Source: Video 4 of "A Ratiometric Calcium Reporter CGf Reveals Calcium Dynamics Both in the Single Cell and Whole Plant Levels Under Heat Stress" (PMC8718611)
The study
The authors built a calcium reporter, CGf, by fusing mCherry to GCaMP6f, and used it to image cytosolic calcium in Arabidopsis thaliana leaves and pollen tubes, with and without heat.

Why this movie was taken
It appears to belong to the unheated, room-temperature imaging that tests the reporter at subcellular resolution. Pollen tubes expressing CGf were germinated on agar medium and probably filmed by spinning disk confocal (63x). Green should be GCaMP6f (brighter when calcium rises) and magenta mCherry (calcium-independent reference), merged in one panel. The paper calls the first 10 µm of a tube the tip and the next 50 µm the shank. The clock, apparently min:s, runs from 00:00 to 18:08; many frames may be duplicates. The scale is not known.

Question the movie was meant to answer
How does cytosolic calcium behave over time in the tip and shank of unheated pollen tubes?

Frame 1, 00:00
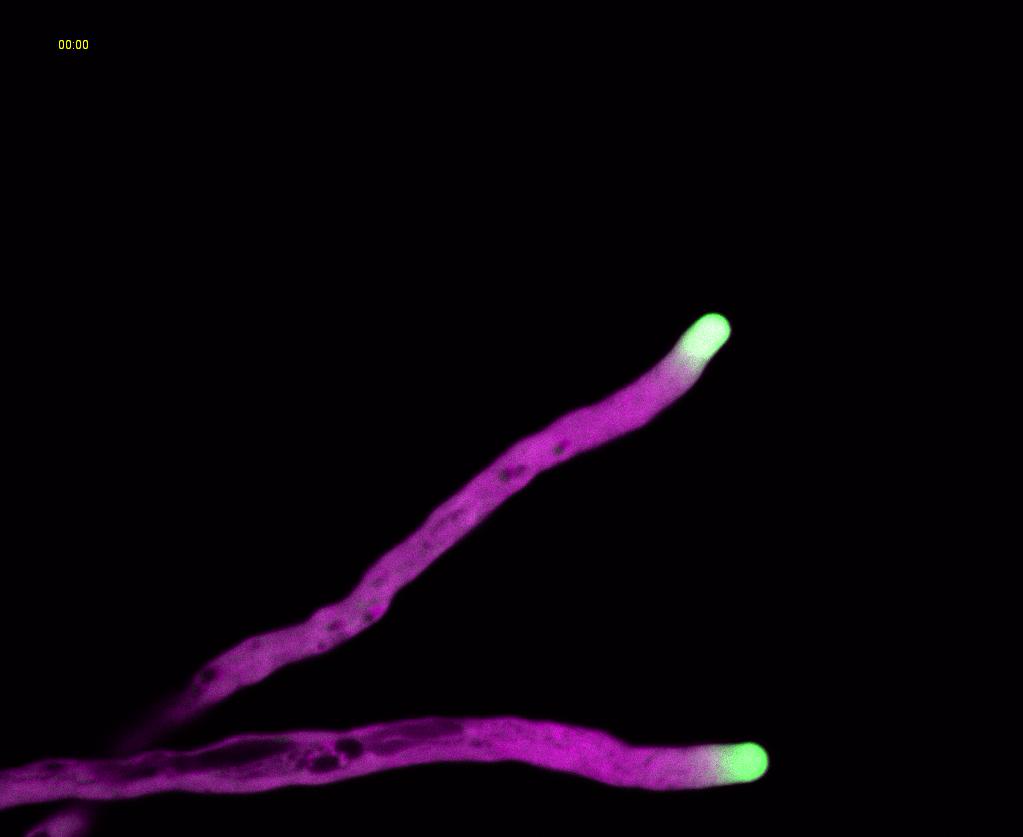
Two Arabidopsis pollen tubes are each holding a steep calcium gradient at the tip, the polarity typical of a tube that is growing or ready to grow, though one frame cannot show elongation. In each, GCaMP6f dominates the dome and fades within one or two tube widths into a shank dominated by mCherry. Because both proteins are fused in CGf, mCherry marks where reporter is present, so its presence along the shank means that calcium there is low, not that the sensor is missing. The upper tip is also strong in mCherry, and GCaMP6f is at the display ceiling in both domes, so the merged image cannot rank the two tips by calcium.

A pollen tube is a single cell that extends only at its apex to carry sperm to the ovule. In other work, calcium enters through channels in the apical plasma membrane while pumps and internal stores clear it behind, and the gradient helps steer actin and vesicle secretion. In the lower tube, two compact, dark bodies behind a longer, paler one are probably the two sperm cells following the vegetative nucleus, the usual order in Arabidopsis (PMC7529407); the large elongated space behind them is probably vacuole. Smaller gaps in the upper tube may be vacuoles or organelles. Both tips lack such large compartments.

The recording asks whether tip calcium stays steady, oscillates or collapses without heat, and whether the shank follows.

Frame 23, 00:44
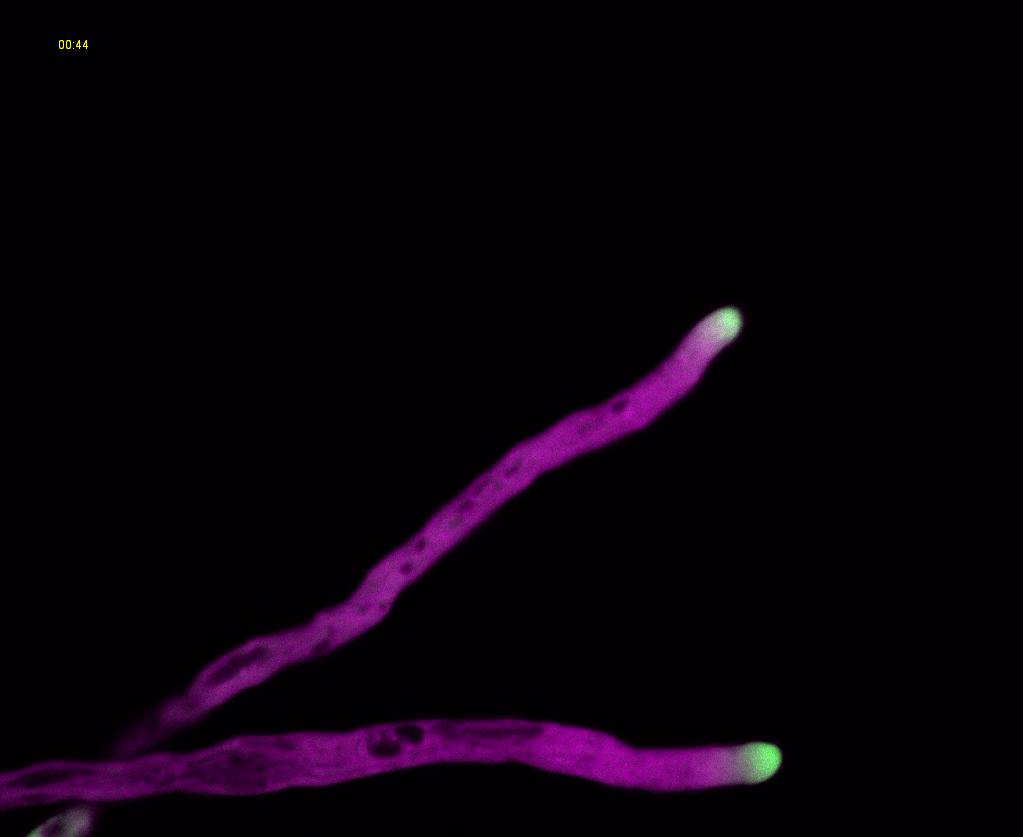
Both tubes are growing, and tip calcium is fluctuating rather than steady. Each apex advances by about a third of a tube width in 44 s, confirming active elongation. In the lower tip, GCaMP6f halves at 00:08 and is back within 2 s, then falls further at 00:20–00:22 and is back by 00:24. The upper tip stays near the display ceiling until about 00:34, then dips at 00:36 and 00:44. The tips therefore change independently, which argues against a shared disturbance. Brief interruptions of influx against continuing clearance probably drive this, and swings this short can be missed between frames 2 s apart.

The shank has its own, stronger signals. From 00:06 to about 00:12 calcium rises in the lower tube around and just behind its probable sperm cells. At 00:20 the upper tube flashes over roughly five widths of shank, about eleven widths behind the apex, then is quiet again 2 s later. From 00:36 calcium also rises in the segment beyond the crossing, possibly the upper tube's older shank. Release from internal stores or local influx could explain these.

The lower tube's probable sperm cells and vegetative nucleus move tipward faster than the apex advances, so they are being transported rather than carried by growth.

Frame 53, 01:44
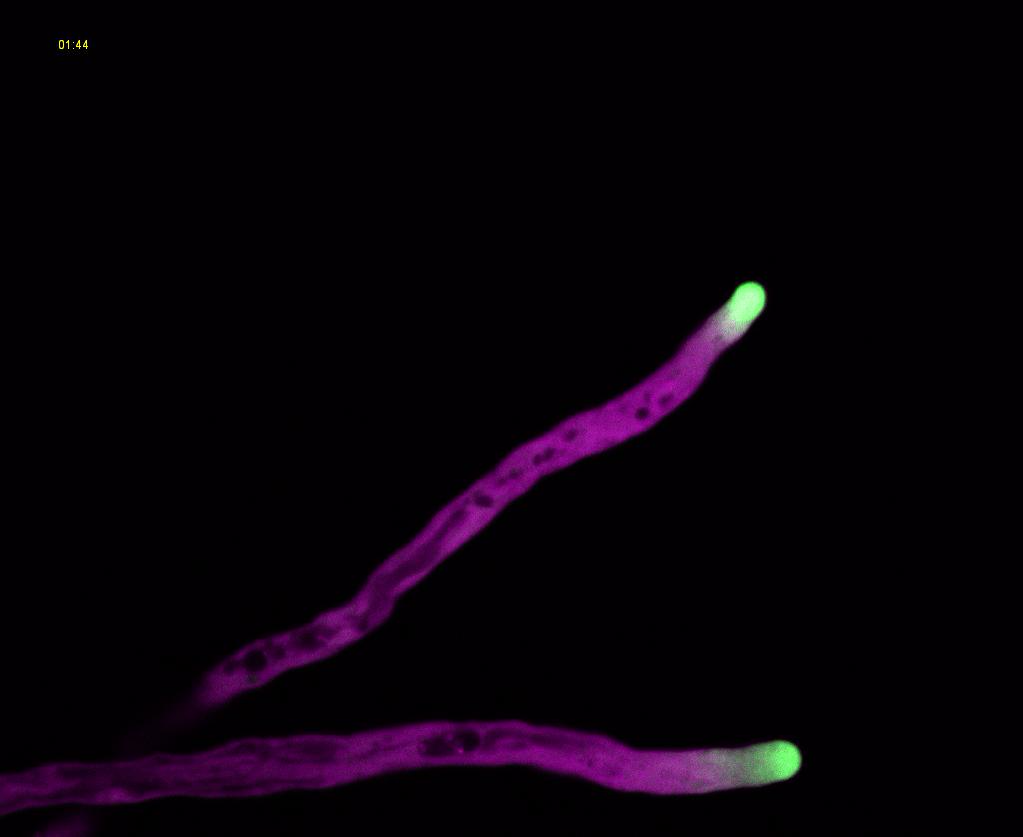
Both tubes keep elongating, but their tip calcium follows different patterns. The upper tip is high in most frames, with isolated drops lasting one or a few frames (near 00:44, 01:04, 01:16 and 01:28) and no detectable rhythm. Because mCherry does not drop with it, calcium must be cleared within seconds, probably by pumps and buffering once influx slackens.

The lower tip fluctuates similarly. At 01:32 calcium also rises in its near shank, centred about two widths behind the apex, and stays up through 01:44. The rise appears between one frame and the next, 2 s apart, which favours local release or influx over slow backward spread from the tip. This tube advances about 0.4 widths, the upper about 0.9, so a broader calcium zone does not mean faster growth.

The calcium rise beyond the crossing has gone by 00:54, confirming it was transient. The upper tube's shank gives weak single-frame rises at 00:46 and 01:26. From about 01:10 a long, reporter-poor body comes tipward along the upper shank, followed by two rounder, darker ones. The order and pairing suggest the vegetative nucleus leading the two sperm cells, rather than vacuoles, though no marker confirms this.

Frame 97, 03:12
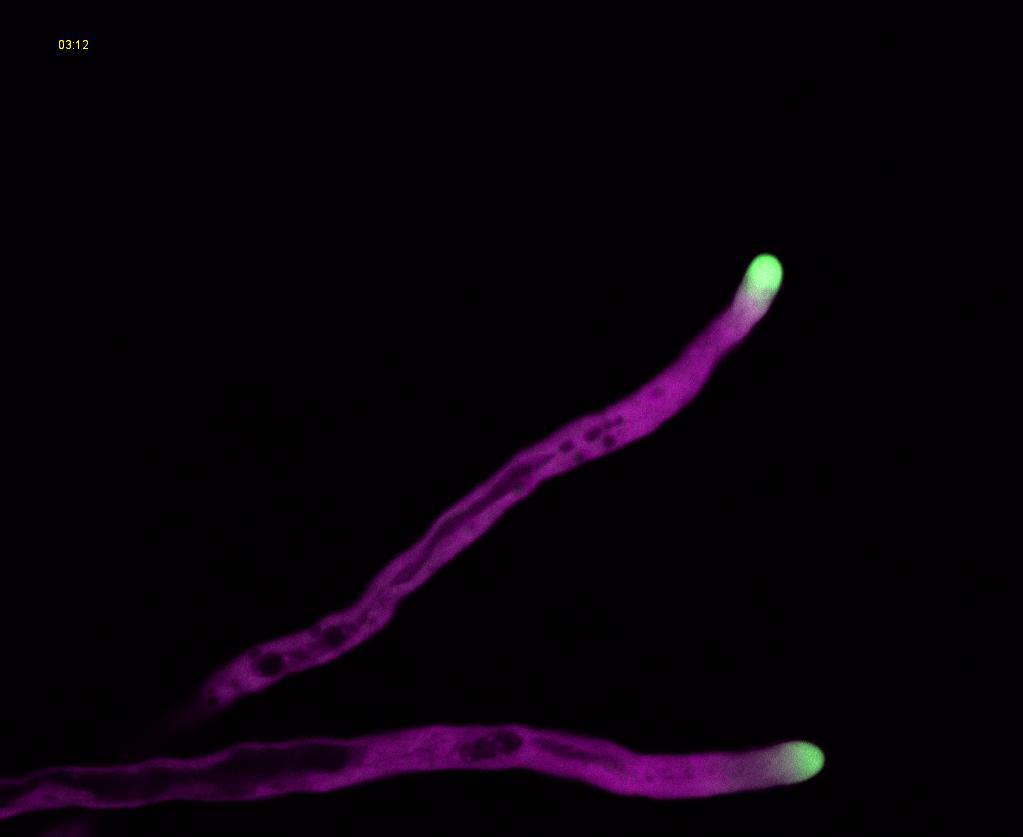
The upper tube now fires strong calcium transients along its shank, separate from the tip gradient. Brief mid-shank rises at 01:52 and 01:58 are followed by a larger one, several widths long, at 02:10–02:16. At 02:22 a still stronger flash surrounds the probable sperm cells about fifteen widths back and is almost gone 2–4 s later. At 02:26 a focus switches on about four widths behind the apex and lasts until about 02:56, then again at 03:00–03:08. The order is middle, rear, front, and the front focus appears at full strength while staying in one place, so these are separate standing events rather than one travelling wave. Lower calcium between that focus and the tip argues against backward diffusion; local store release or plasma-membrane influx is likelier.

The tip drops sharply at 02:42 but is high again within seconds, while the focus continues, so the two are not tightly coupled here. The apex still advances nearly one width.

The lower tube's near-shank rise ends at about 01:58. Its tip then collapses at 02:00, as calcium rises about four widths back near the vegetative nucleus, and is high again by 02:06. Another brief shank rise follows at 02:16. A large vacuole fills much of its older shank, probably by fusion, swelling or movement.

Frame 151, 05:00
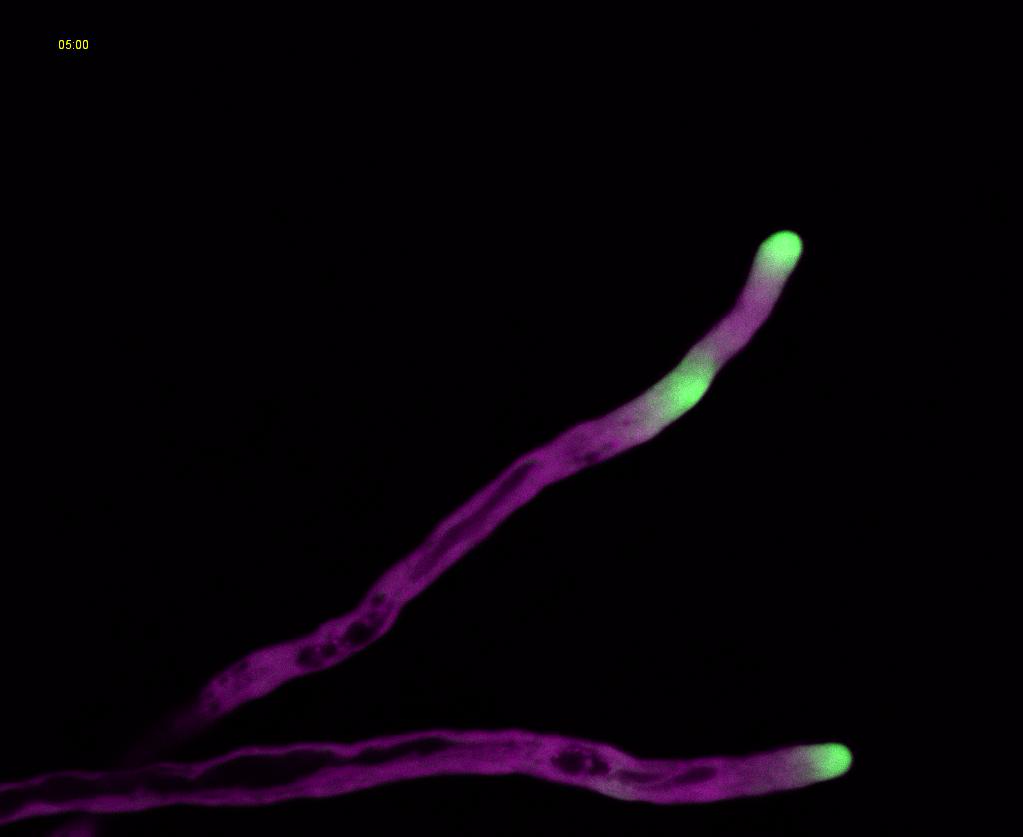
The upper tube has fired its near-tip shank site again after a quieter stretch. Small, brief rises occur at 03:56 and 04:12, then at 04:36 and 04:42 at the leading end of the long body that is probably the vegetative nucleus. At 05:00 a strong focus switches on within 2 s about five widths behind the apex. It lies at the same place in the tube as the focus of 02:26–03:08, although the apex has since grown about one width away. A fixed site suggests a local patch of store or plasma membrane that fires repeatedly, rather than a signal tied to the tip. The tip remains high, with low calcium between, so the two pools are distinct.

The lower tube now has repeated shank events: calcium rises around its probable vegetative nucleus at 04:04–04:10, briefly shifting tipward, again at 04:30, and at a small focus from 04:48. Its tip is mostly low from 04:36 to 04:56 and recovers by 04:58. A link is possible, but this tip has also dipped alone.

The upper apex advances 0.9 widths and the lower 0.65, with the lower slowing after about 04:10. Its paired bodies, probably sperm cells, move tipward about three times farther, consistent with active transport.

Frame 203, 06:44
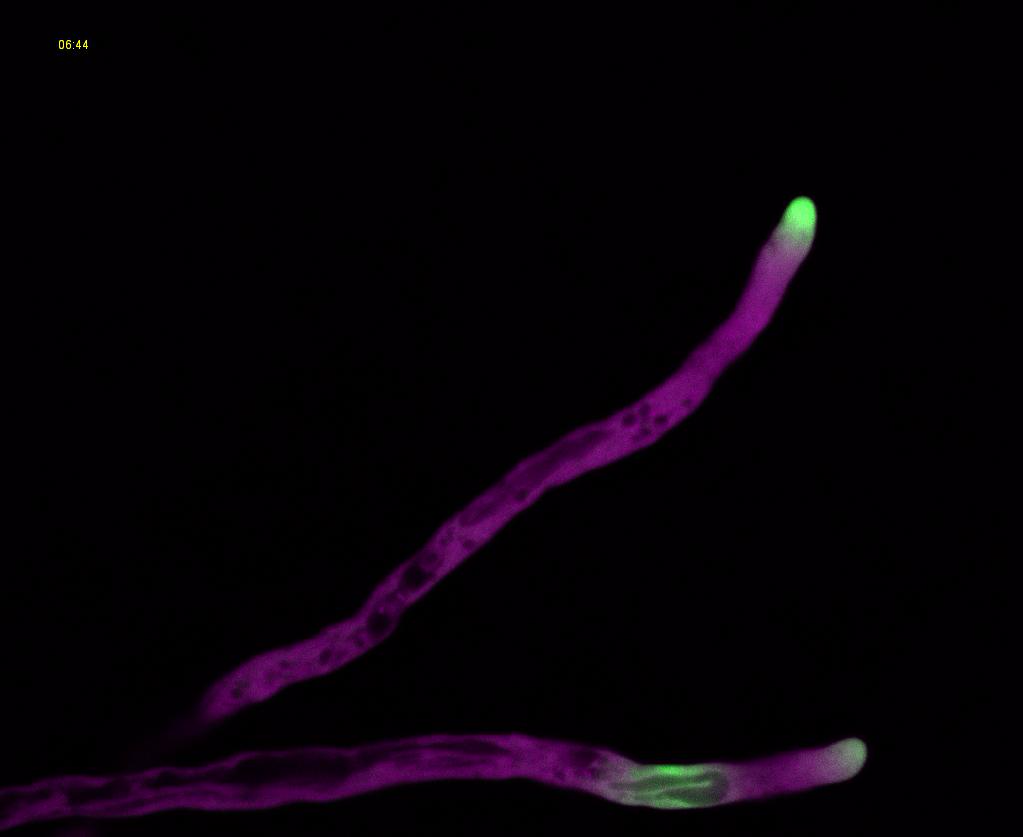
Both tubes are firing repeated shank transients at preferred places. In the upper tube the focus ends by 05:10, then the same site fires again at 05:36–05:40 and 06:12–06:20, now nearly six widths behind an apex that keeps moving away. Three further bursts at one place without displacement argue for a fixed source, not a wave running to the tip. The bursts leave tip calcium high.

The lower tube fires beside its probable vegetative nucleus at 05:10–05:18, 05:36 and 05:56, and in vacuolated older shank at 05:42–06:06. At 06:44 it fires strongly about four to five widths back. That signal is brightest in thin cytoplasm wrapped around the elongated, reporter-poor body, probably the vegetative nucleus, which fits release from surrounding endomembranes such as the nuclear envelope or ER, or influx across nearby plasma membrane; the movie cannot tell these apart. The tip was high until 06:40 and dropped at 06:42, one frame before this event, so the shank rise did not cause the drop. Both may share an upstream change.

Lower tip calcium swings every ten or so seconds throughout. The upper apex advances just over one width, the lower 0.4. The upper tube's nucleus-like body and the pair behind it move tipward farther than the apex.

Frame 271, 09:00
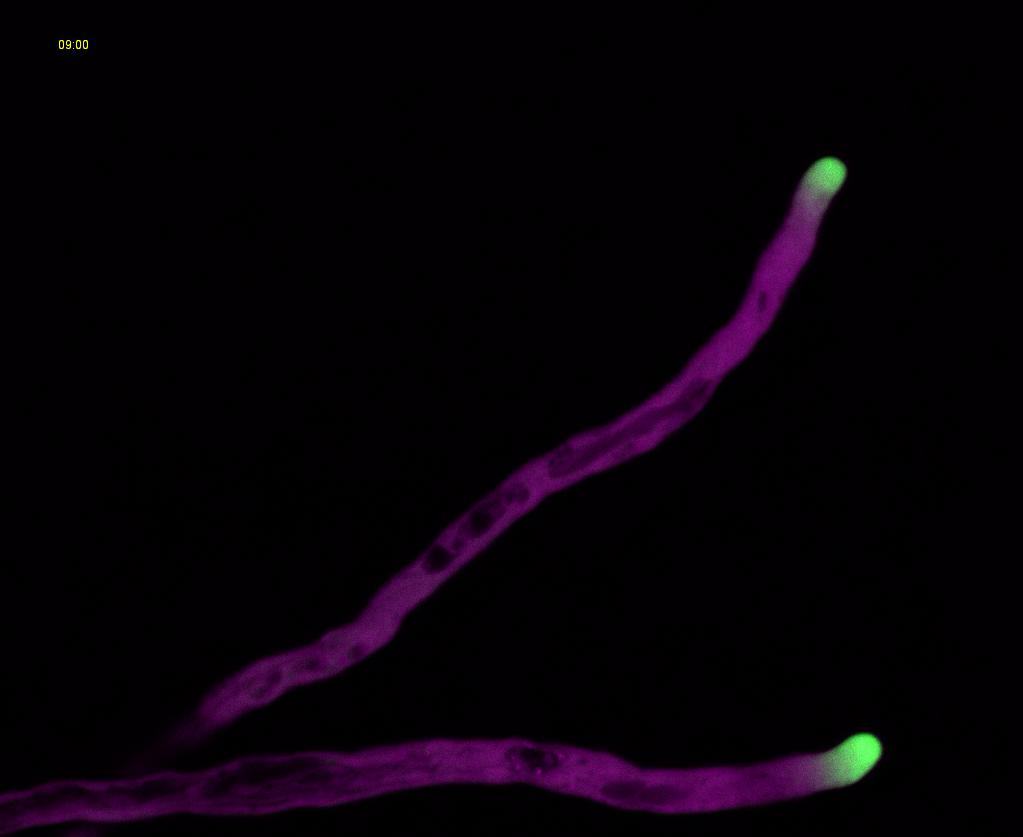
The tip gradient persists in both tubes, but their shanks are not quiet. The lower tube's transient around its probable vegetative nucleus flickers until 06:58 and is gone by 07:00. Further rises follow at 07:12, in the near shank at 07:24–07:44, and briefly at 08:18 and 08:52–08:54. In the upper tube a strong transient lights several widths of shank about ten widths back from 08:46 to 08:58, again in cytoplasm around the nucleus-like body. It switches on and off within 2 s, as a channel or store opening and closing would.

Fluctuations in the two tips are uncorrelated, so each cell sets its own calcium balance. The lower tip weakens gradually, falls almost to shank level at 08:54 and surges by 09:00.

The upper tube advances 1.4 widths, the lower 0.4 and slowing.

In the lower shank, the paired dark bodies with bright inclusions, probably the two sperm cells, move back nearly three widths by about 08:10, with the nucleus-like body ahead of them also moving back, then all move tipward again. Back-and-forth movement with pauses is typical of Arabidopsis sperm cells, and a model with kinesins linking microtubules and actin can reproduce it (PMC7921805), so opposing motors are a better guess than simple streaming.

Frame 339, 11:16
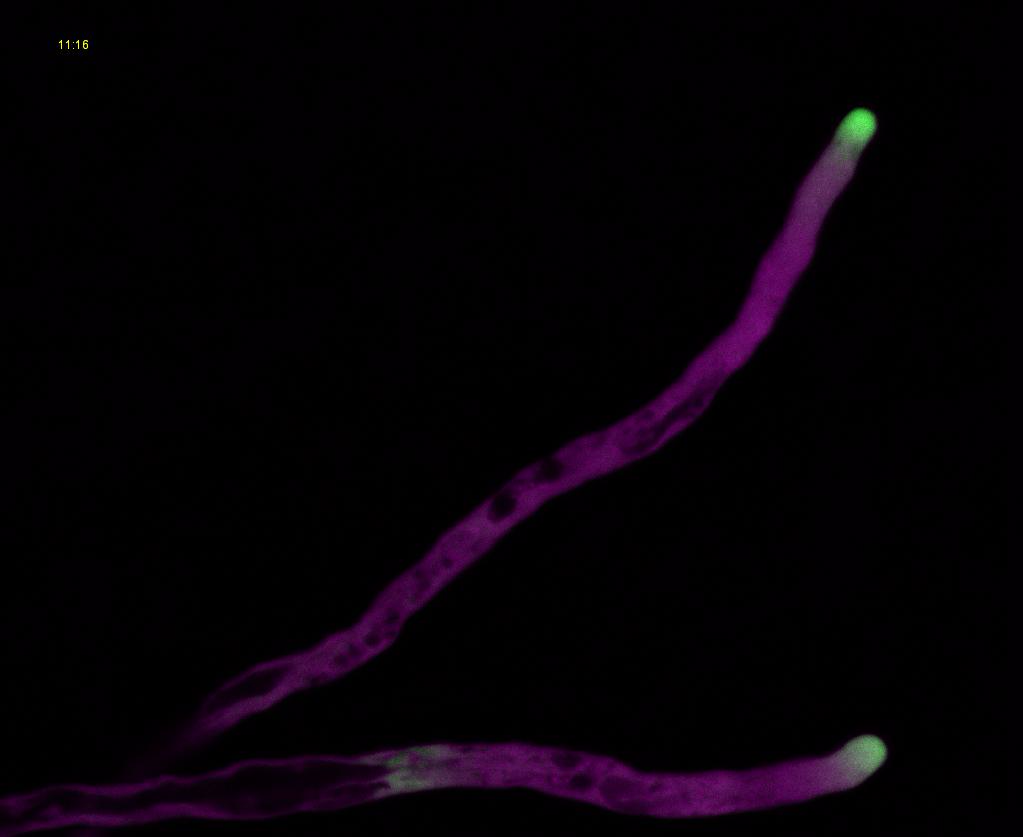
The lower tube has switched from a fluctuating tip gradient to full calcium spikes, and its growth has nearly stalled. Its tip falls almost to shank level and rebounds eight times between 09:06 and 11:00, about every 16 s, with peaks as high as before. Its apex advances only about a tenth of a width, against 1.6 for the upper. In other Arabidopsis tubes, growth arrest brings the same change, a lower baseline with spikes about 17 s apart (PMC5853864). Growth was already slowing for several minutes before these collapses, so they are more likely to accompany arrest than to start it.

The lower shank is also very active. Calcium rises ahead of the probable sperm cells at 09:26–09:40, just behind them at 09:54–09:56, ahead again at 09:58–10:08, in the near shank at 10:14–10:32 and 10:44–11:10, and far back at 10:16, 10:38 and 11:14. The order jumps forward and back, so it does not form one tipward wave. Some rises begin as the tip falls, suggesting loose coupling.

The upper tip fluctuates from frame to frame but never collapses this way. Its shank flashes strongly for one frame at 09:18, just behind the paired bodies, and more weakly at 09:40.

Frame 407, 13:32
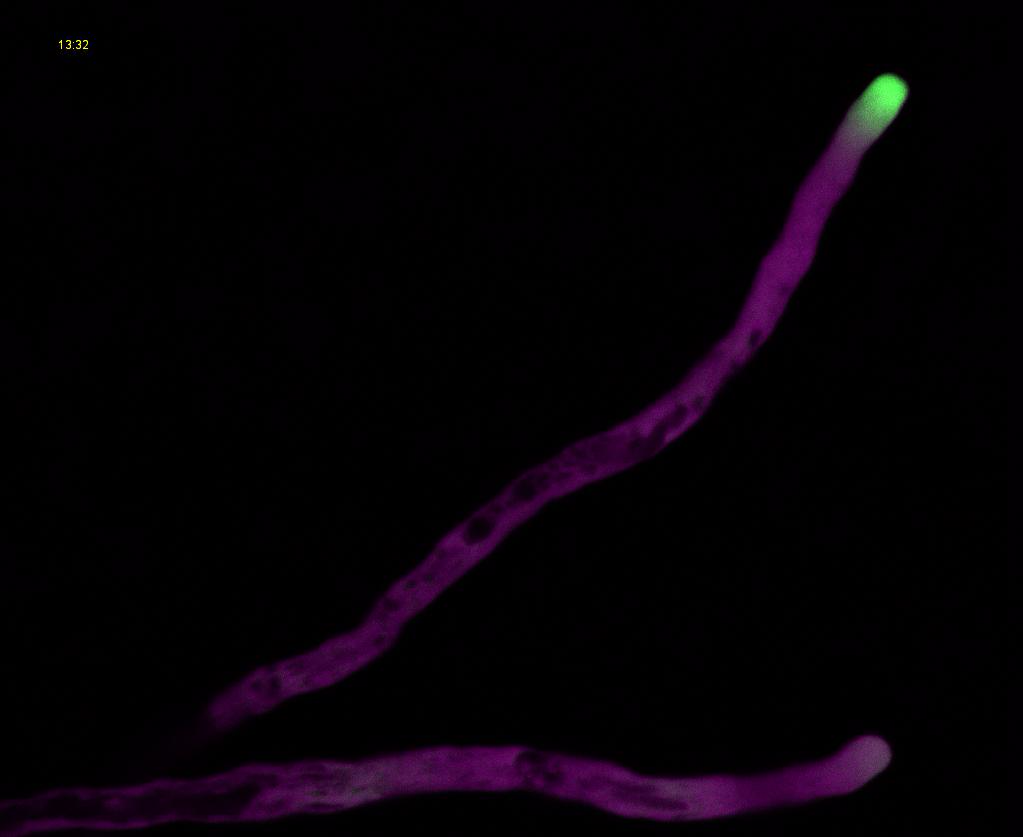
The lower tube keeps spiking at its tip while growth remains almost arrested. Its tip collapses seven times between 11:32 and 13:28 and rebounds between collapses, peaking at 12:24. The apex advances only about a tenth of a width, so calcium peaks do not restore growth here; sustained influx or intact secretion may be missing.

Its near shank, about two widths back, carries a raised calcium zone at 12:08–12:20 and again from 12:26 to 12:46, while the apex rises and collapses. Because this focus outlasts the tip peaks, it is not simply calcium retreating from the apex; local release or influx there is likelier. It is gone by 12:48. The far-shank focus of 11:16 fades by about 11:44, with weaker brief rises there at 12:28 and 12:42. At 13:32 two broad, fainter rises appear together in a single frame, one near the probable vegetative nucleus and one behind the sperm cells, with low calcium between.

The upper tube advances 1.3 widths with only faint, brief shank rises, and its tip fluctuates without collapsing. Small compartments travel into its near shank but leave the apex clear. Its paired bodies slip back toward the grain near 12:50 and return, as the lower tube's pair did earlier.

